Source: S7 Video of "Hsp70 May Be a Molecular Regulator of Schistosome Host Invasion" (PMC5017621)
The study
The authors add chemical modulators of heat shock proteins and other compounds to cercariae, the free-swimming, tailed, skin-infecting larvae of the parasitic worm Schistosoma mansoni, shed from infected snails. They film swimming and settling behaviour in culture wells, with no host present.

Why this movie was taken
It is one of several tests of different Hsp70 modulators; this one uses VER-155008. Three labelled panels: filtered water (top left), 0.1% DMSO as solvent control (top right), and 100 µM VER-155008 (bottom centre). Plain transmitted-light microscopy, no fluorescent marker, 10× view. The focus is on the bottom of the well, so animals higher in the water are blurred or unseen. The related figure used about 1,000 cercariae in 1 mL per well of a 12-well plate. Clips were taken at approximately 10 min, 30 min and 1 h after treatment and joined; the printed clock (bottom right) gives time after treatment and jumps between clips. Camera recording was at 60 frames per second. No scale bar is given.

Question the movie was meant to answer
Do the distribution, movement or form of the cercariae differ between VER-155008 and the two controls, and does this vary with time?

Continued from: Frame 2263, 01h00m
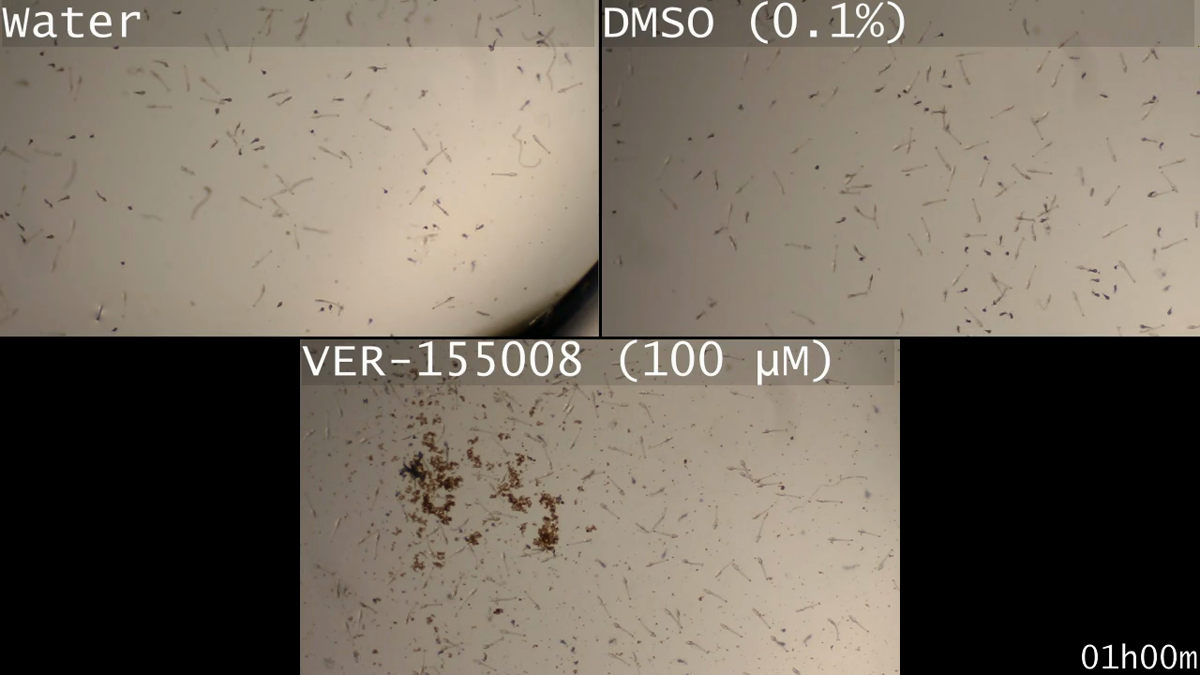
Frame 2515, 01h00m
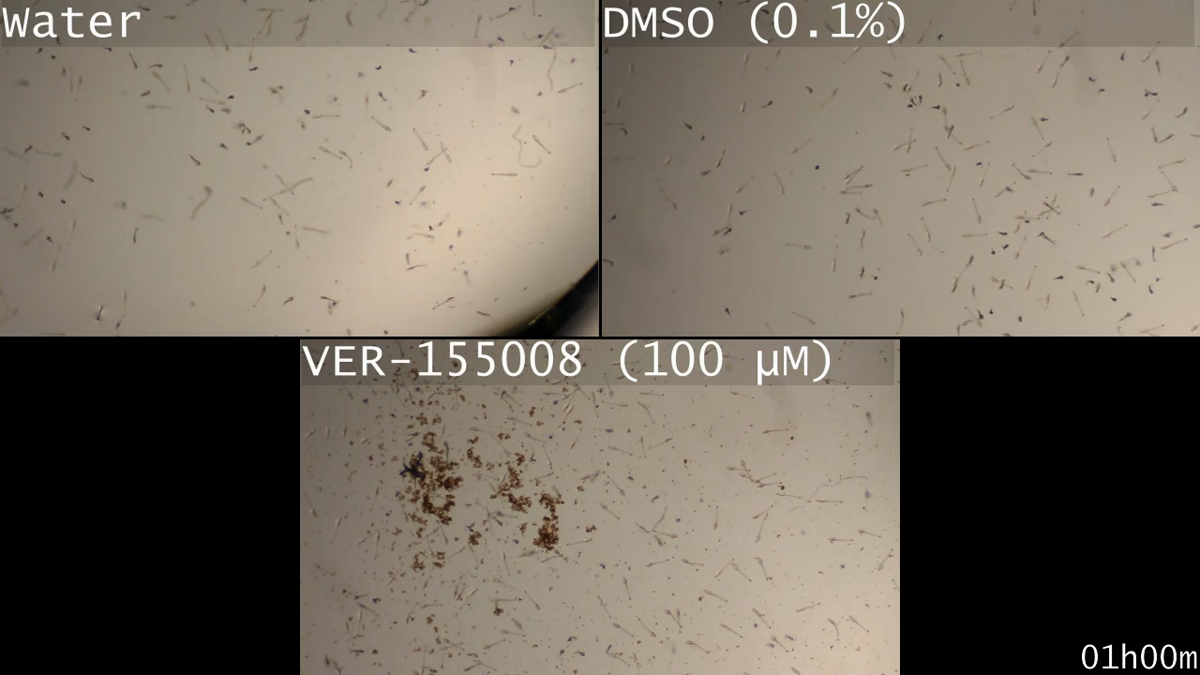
Larvae in DMSO are still making short excursions off the bottom at one hour, so settling in this solvent control does not mean they have lost the ability to swim. In the loose cluster of dark larvae, some members soften out of focus while others sharpen, and by the end several are blurred together almost where they began. Brief tail-driven lifts followed by sinking would explain this, although fast beating in place could also blur them. Another dark group keeps changing angles without dispersing, while the crossed, straight larvae beside it hardly move.

In water, dark larvae near the wall shift and blur too, beside extended ones that stay put. With VER-155008, most extended larvae hold their angle, but about 50 dark ones still turn, shift or blur, away from the clumps as well as beside them, and one newly appears as a blurred body over the sparse side, so some treated larvae also lift. The granular clumps do not stir.

The active larvae in the three wells behave alike, pausing and then moving in bursts, with similar shares relocating at any moment. Any drug effect here is in how many are active, by an unresolved mechanism, rather than in an altered way of moving.

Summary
Cercariae swim with a striated-muscle tail on a fixed glycogen store (PMC2632657), alternating bursts with sinking, so larvae that swim less should gather on the bottom. At 10 min, water had about 40 moving larvae in view and about ten extended, still ones; DMSO had about 50 moving and some 40 still; VER-155008 had about 40 moving among roughly 90 still. At 30 min the contrast closed: about 60 treated larvae moved, as many as in DMSO and more than in water (about 26), and still, extended larvae were about as numerous in DMSO as under the drug. By 1 h about 50 treated larvae moved, against 60 in water and 75 in DMSO. In every well active larvae were compact and dark, pausing and then turning, shifting or briefly blurring, probably through short lifts. VER-155008 may lower the share of larvae that are active at 10 min and 1 h, but does not abolish contraction or lifting or cause mass tail loss. Whether this comes from Hsp70 block, off-target toxicity or uneven sampling is unknown. About 20 and 30 minutes between clips were unrecorded.

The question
Partly answered. Movement: the rough active share was lowest under VER-155008 at 10 min (about a third, against about half or more in the controls), indistinguishable from both at 30 min, and somewhat lower at 1 h. The number of active larvae did not fall with time. Distribution differs most at 10 min, when still larvae crowd the treated view; settling in the controls narrows this later. Form differs little: straight, tailed bodies occur in all wells, unlike the curled, tangled larvae that another Hsp70 modulator, PES, gives in a companion movie. Single fields limit all of this: in a companion movie, plain-water views held from about 24 to 93 moving larvae between 2 min and 4 h. Changing views, bottom-only focus and faint larvae missed by counting add uncertainty; viability, Hsp70 specificity and reproducibility remain untested.

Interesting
1. Granular material in the VER-155008 well is scattered at 10 min, concentrated at 30 min and in coarser, separate clumps at 1 h, with live larvae among it at 30 min. Its grains show no larval outline and never move within a clip, whereas the PES clumps in a companion movie are visibly tangled larvae. It could be precipitating drug or gland secretion, gathered by currents or larvae. I am confident it is clumped and mostly not larvae, not of its identity. Test drug without larvae, then stain for secreted glycoproteins.

2. Active and motionless larvae lie side by side in all three wells, and an extended posture goes with stillness whatever the treatment. They could be alternating rest with activity or differ in age, energy or sensitivity. The split is clear, the cause unknown. Track individuals for an hour, with viability dye and glycogen assays, using cercariae of known shedding age.

3. Long, wavy threads, unlike cercariae, lie in DMSO at 10 min, in water at 30 min and 1 h, and in the drug well at 1 h, so they are not tied to one treatment. They could be fibres or snail-associated worms carried over with the larvae. Their presence is fairly certain, their identity very uncertain. Examine them at higher magnification, and compare filtered with unfiltered shedding water.

